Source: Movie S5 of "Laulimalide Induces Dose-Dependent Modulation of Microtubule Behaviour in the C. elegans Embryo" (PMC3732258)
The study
The authors make the eggshell of one-cell C. elegans embryos permeable by RNAi (perm-1 or ptr-2; which one was used here is not stated), add microtubule drugs at a chosen stage, and film the first mitotic division. They compare several doses of laulimalide with paclitaxel, nocodazole and a 5% DMSO control.

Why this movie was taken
It is one of the dose series, a single embryo given 50 nM laulimalide. Strain MAS91 expresses GFP-beta-tubulin (green, microtubules and centrosomes) and mCherry-histone (red, chromatin). Spinning-disc confocal, 60x objective; two-colour stacks of 5 planes 2 µm apart, with a stated interval of 15 s, shown as projections. One panel. The printed clock, apparently min:s, runs from -00:35 to 11:15; zero is drug addition, which the methods place after pronuclear centering. In the paper's figures posterior is to the right; this is not stated for the movie. No scale bar.

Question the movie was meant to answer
What, if anything, does this dose of laulimalide do to the microtubules, centrosomes, chromosomes and division of the one-cell embryo?

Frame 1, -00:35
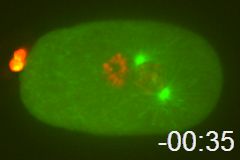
This one-cell C. elegans embryo is in mitotic prophase, before drug addition, and is bringing its two parental genomes together. The polar bodies, bright with histone, mark the probable anterior end. The oocyte pronucleus, its chromatin in condensing clumps, lies close to the sperm pronucleus, whose fainter chromatin sits between two centrosomes. Sperm supply those centrosomes, which recruit maternal pericentriolar material and nucleate microtubules. GFP-tubulin shows both as compact, bright foci with fine astral fibres radiating into the cytoplasm, and no spindle has formed.

Normally, dynein and these asters draw the pronuclei together, centre them and rotate the centrosome pair onto the long axis. After nuclear envelope breakdown, microtubules capture the holocentric chromosomes; cortical pulling then shifts the spindle posteriorly, so cytokinesis is unequal. Here the pair still lies slightly posterior of mid-embryo and the centrosome axis is oblique, so centration and rotation look unfinished.

In other work, laulimalide binds β-tubulin outside the taxane site and stabilises microtubules. The experiment asks whether 50 nM disturbs the rapid turnover this sequence needs, or is too little to matter. With two discrete asters and no obvious ectopic arrays, this frame is the embryo's own pre-drug baseline, although its eggshell has already been permeabilised by RNAi.

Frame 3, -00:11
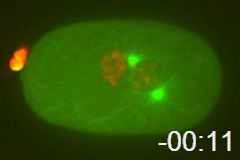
The embryo is centring its pronuclei, still without drug. Both centrosomes have shifted anteriorly by nearly 2 µm, if the embryo is about 50 µm long, and the sperm pronucleus between them by about 1 µm. The oocyte pronucleus moved less in the same direction, so the gap between the two has narrowed. The line joining the centrosomes is as oblique as before, so centration is advancing while rotation has yet to show.

In other work, dynein held on cytoplasmic organelles and at the cortex pulls on astral microtubules. Asters nearer the posterior have longer fibres reaching anteriorly, which favours movement toward the centre. Long tubulin fibres now extend from the posterior-lying aster into the anterior cytoplasm, consistent with this, though the frames cannot show force.

Chromatin in the oocyte pronucleus looks more threadlike and remains confined to a round territory, as expected of prophase condensation inside an intact envelope. Long microtubules are therefore part of this embryo's untreated state and should not later be credited to laulimalide by themselves.

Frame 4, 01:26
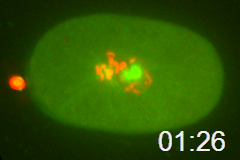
The embryo has completed centration and rotation during the 97 s gap that spans drug addition. The centrosome midpoint has moved from about 63% to 48% of embryo length, and the centrosome axis now lies almost along the long axis instead of oblique to it. The embryo also rolled, since the polar-body view changed, so part of the apparent rotation could be viewpoint; the anterior shift is too large for that.

The chromatin threads have condensed into thick, discrete chromosomes. Oocyte chromosomes cluster around a weaker, out-of-focus tubulin focus with fine fibres radiating from it, which identifies it as the anterior centrosome. Sperm chromosomes lie at the edge of a round territory of diffuse histone, next to the bright, slightly lobed posterior centrosome. That histone is still confined, so the sperm pronuclear envelope is intact and this is late prophase.

The posterior centrosome has grown and brightened, as expected when mitotic centrosomes recruit more nucleating material. Long fibres are fainter than before drug. The paper's DMSO embryo also shows less fibre contrast across the same gap, so 86 s of laulimalide is not needed to explain all of the loss.

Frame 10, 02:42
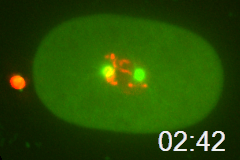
The embryo holds its two mitotic centrosomes nearly along its long axis, one at each end of the chromosome group, while its pronuclear envelopes stay closed. The anterior centrosome has brightened to match the posterior one. Maturation, movement into the imaged planes, or both could explain that.

Tubulin remains excluded from a dark zone between the centrosomes, a few per cent below the cytoplasm, and diffuse histone still fills a rounded territory beside the posterior centrosome. Together they show that the nuclear barrier still works. In other work, soluble tubulin entering the pronuclear space is the sign that it has failed (PMC10355831).

The chromosomes have condensed into separate short rods that curve around the anterior centrosome and scatter between the poles, with no plate, as expected before microtubules can reach kinetochores.

Only sparse, mostly short fibres surround the centrosomes, with no cytoplasmic bundles or extra foci. In the paper's DMSO embryo, astral fibres at about the same clock time reach well toward the cortex. After 162 s, laulimalide has therefore not blocked centrosome alignment, but it has probably reduced astral microtubules.

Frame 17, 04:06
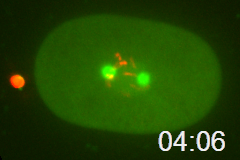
The embryo enters prometaphase as its pronuclear envelopes become leaky. The dark, tubulin-free zone between the centrosomes fills by about 03:30, and by 04:06 tubulin there is about 25% above the cytoplasm. Over the same minute the diffuse histone beside the posterior centrosome fades and is nearly gone. Opposite flows of two soluble markers are hard to explain by focus alone, so envelope breakdown starts at about 03:20 to 03:40. The excess tubulin need not be polymer: in other work, soluble tubulin concentrates in the nuclear region at this stage, about twofold in mitotic C. elegans embryos (cited in PMC11222656).

The chromosomes are slimmer, better separated rods. Fewer wrap around the anterior centrosome and more lie between the poles, at varied angles and without a plate. This disorder is expected when microtubules are only now reaching kinetochores.

The centrosomes remain two compact foci and have moved apart by about 1 µm (50 µm embryo assumed). The tubulin between them is an even haze without distinct spindle fibres, and astral fibres are at most faint, whereas the DMSO embryo shows clear asters in prometaphase. No ectopic foci or bundles are evident.

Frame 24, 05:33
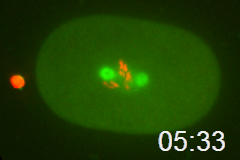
The embryo is now congressing its chromosomes, so spindle microtubules have probably captured most of them. Until about 04:57 the chromosomes lay around the edge of the former nuclear space, which tubulin had filled to about 1.3 times the cytoplasmic level by 04:30. Over the next 24 to 36 s most collapsed inward into a rough band between the centrosomes. Microtubules have had access since envelope breakdown, so this delay of a minute or more reflects capture and movement rather than a closed envelope.

The poles drew together by about 1 µm up to 04:57, then regained that distance as the band formed (50 µm embryo assumed). Weak outward pulling by sparse asters, followed by spindle fibres pushing the poles apart, could explain this, though tilt could also contribute.

The anterior centrosome now has a dimmer tubulin centre, consistent with microtubules surrounding pericentriolar material; the DMSO embryo shows the same rings. At least two rods remain beside that centrosome, outside the band. They may simply be late to congress, so they are not yet evidence of a 50 nM laulimalide defect.

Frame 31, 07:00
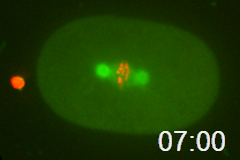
The embryo has finished congression, so its spindle can capture and align chromosomes in 50 nM laulimalide. The rods left beside the anterior centrosome joined the band by about 06:09, showing that they were late rather than lost. By 06:21 the chromosomes form a narrow plate, tightest at 06:47, with tubulin haze tapering from each pole toward it. That is nearly three minutes after envelope breakdown; untreated embryos elsewhere took about two (PMC11022077).

The centrosomes drew apart by roughly 1 µm, to about 10 µm (assuming a 50 µm embryo). The DMSO embryo's spindle is already about 14 µm long before its sisters part, so this metaphase spindle is short. At 07:00 the plate is looser and looks like two or three uneven columns. This could be the start of sister separation, but tilt or imperfect alignment could look similar, and no clear gap yet divides two sets.

The spindle remains slightly anterior of the middle, at about 47% of embryo length. The DMSO spindle moves to about 58% while still in metaphase. Astral fibres, clear in that control, remain hard to resolve here, so weaker cortical pulling is a likely link.

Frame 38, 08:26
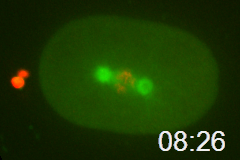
The embryo's chromosomes lose the outline of a compact plate, but whether its sisters have begun to part cannot be read. From about 07:25 the chromatin dims and blurs, and by 08:26 it is an irregular arc with an outlying cluster, still between the poles. Its spread along the spindle axis grows by about a third, which fits either early separation or a tilted plate. The neighbouring polar body does not dim while the chromatin signal falls by about 40%, and the second polar body comes into view. Rolling or refocusing therefore accounts for at least some of the blur, and a chromosome defect is not shown.

The poles move apart by only about 0.5 µm (50 µm embryo assumed), and the spindle stays at 46 to 47% of embryo length. No anaphase elongation has begun. The DMSO embryo parts its sisters within about a minute of forming a tight plate, so metaphase here is probably prolonged, by the spindle checkpoint or by weak forces.

The posterior centrosome enlarges into a tubulin ring, and faint astral fibres appear at both poles from about 07:50. Rings and asters of this kind also form in the control before and during anaphase.

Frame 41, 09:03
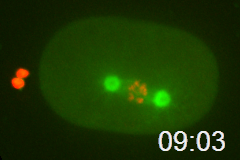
The embryo enters anaphase as its spindle swings toward the posterior. The chromosomes sharpen into clumps on two sides of a hollow, and the two sides are about 1.7 µm apart along the spindle axis at 08:39 and 2.5 µm by 09:03 (50 µm embryo assumed). That steady opening favours separating sisters over an oblique plate, although chromatin still bridges the gap. The first resolvable separation comes about five minutes after envelope breakdown, against a little over three in the DMSO embryo.

The spindle midpoint moves about 3.5 µm posteriorly and nearly 3 µm sideways, from just anterior of mid-embryo to about 54% of its length, fastest at first. Cortical pulling is therefore present. In the control, most of this posterior shift precedes anaphase, so here it is late. Faint astral fibres reach from the posterior centrosome toward the nearby cortex, a plausible route for dynein to pull, though force is not seen.

The poles also separate by about 2.5 µm, mostly by 08:39. The posterior pole brightens in that same step, so some of this may be tilt being undone. Fibres now outline the spindle between the poles. Both centrosomes remain single, with ring-like tubulin and no extra foci.

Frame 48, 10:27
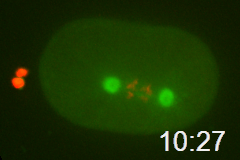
The embryo carries its two chromatin groups apart, slowly. The gap is clear by about 09:27 to 09:51, and the spacing grows from about 2.5 to 4 µm in 84 s (50 µm embryo assumed), roughly 1 µm per minute. In the DMSO embryo the sets part at nearly 5 µm per minute over the first 50 s, as smooth bars. Here each group remains split into clumps around the spindle axis, so whether all sisters have separated cleanly is unclear.

The poles also separate by only about 1.4 µm, mostly by 09:51. Chromosome-to-pole distances barely change, so segregation follows spindle elongation, the main mechanism in untreated embryos too (PMC12621997). The spindle drifts about 2 µm posteriorly, then gives back more than half.

The posterior pole swings sideways by about 1.7 µm around 09:39 and partly returns. The control's posterior pole rocks repeatedly through up to nearly 6 µm. Weak, unsustained cortical pulling is plausible, but unproven.

Both centrosomes dim and astral fibres fade, consistent with mitotic exit, though bleaching or focus could contribute. One flank flattens slightly, without a definite furrow.

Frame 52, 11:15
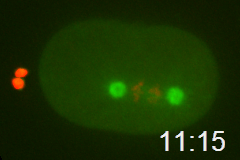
The embryo now appears to be starting cytokinesis while its spindle moves posteriorly again. The flattened flank has become a shallow indentation, about 0.5 µm deep, level with the space between the chromatin groups and on the side farther from the spindle. This is consistent with an early one-sided furrow, which untreated embryos can also show (PMC12013513). The DMSO embryo is indented more than twice as deeply at a similar time after sister separation, so furrowing looks late or weak.

The spindle midpoint shifts nearly 2 µm to about 59% of embryo length (50 µm assumed), close to where the control spindle ends, and its axis swings closer to the long axis. The backward drift at 10:27 was therefore temporary, and cortical pulling is probably intermittent or weak rather than spent.

Chromatin groups separate from about 4 to nearly 5 µm, with little change in chromosome-to-pole distance. They blur and dim, perhaps decondensing, although focus or bleaching could contribute.

In this embryo, 50 nM laulimalide permits bipolar assembly, congression and furrow onset. Segregation is slow and short beside the DMSO embryo, whose poles end about 24 µm apart against 15 here. One embryo of each cannot settle the cause, and this movie ends before division is completed.

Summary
In the one-cell embryo, microtubules from two sperm-derived centrosomes centre the pronuclei, capture chromosomes and, through cortical pulling, position and elongate the spindle. Before drug (-00:35), both asters send long fibres into the cytoplasm while the oocyte pronucleus approaches. By 01:26 the centrosomes are central and lie along the long axis, and by 02:42 astral fibres are sparse. Tubulin enters the nuclear space and free histone leaves it between about 03:20 and 04:06, marking envelope breakdown. Chromosomes collapse into a band between about 05:00 and 05:33 and form a plate by 06:21. The plate blurs from 07:25, at least partly through focus. At 08:39 the spindle swings posteriorly and sideways as the chromatin begins to part. Two opposed groups are clear at about 09:27 to 09:51. By 11:15 they are nearly 5 µm apart and the poles about 15 µm apart (50 µm embryo assumed), and a shallow furrow has begun. Weak astral pulling probably links the sparse asters, short spindle, small pole swing and late posterior shift.

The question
The movie answers this partly. At 50 nM laulimalide this embryo still builds a bipolar spindle, congresses chromosomes (05:33, 06:21), segregates chromatin and starts a furrow (11:15). The centrosomes stay two single foci that become rings, and no ectopic asters or cytoplasmic bundles appear. Against the paper's DMSO embryo, the differences are fewer astral fibres from 02:42 onward, a shorter metaphase spindle (about 10 against 14 µm), a posterior shift delayed until anaphase, and segregation several times slower, ending at about 5 against 9.5 µm. The spindle also lies nearly 4 µm off the long axis. The 100 nM movie goes further the same way: asters are lost, the centrosomes draw together and no spindle or division follows. This suggests a partial, dose-dependent loss of microtubule polymer rather than excess stabilisation, but bleaching and viewing depth could hide fibres. One embryo per condition, and no completed cytokinesis here, limit the claim.

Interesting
The furrow starts on the flank farther from the displaced spindle (11:15). Asters are associated with inhibition of nearby cortical contractility (PMC9799973), but normal one-sided furrowing could look the same. I am moderately sure of the position and unsure of the cause. Filming myosin and counting furrow side against spindle offset in treated and control embryos would test it.

The embryo's outline shortens by about 6% between 02:42 and 11:15, and the gap to the polar bodies widens. The DMSO embryo shortens by only about 3% up to anaphase; the 100 nM embryo loses about 5% over a longer time. Water loss through the permeable shell could crowd the cytoplasm and slow spindle movement independently of the drug's action on tubulin. Confidence is moderate, because dimming blurs the edge. A membrane marker, volume measurement and osmolarity-matched vehicle would test it.

Chromatin takes about five minutes from envelope breakdown (about 03:30) to the first resolvable separation (08:39), against a little over three in the DMSO embryo. Most of the extra time falls after the plate forms. The spindle checkpoint may have delayed anaphase, but confidence is low because the blur from 07:25 could hide an earlier onset. Timing cyclin B loss with and without MDF-1 would test it.

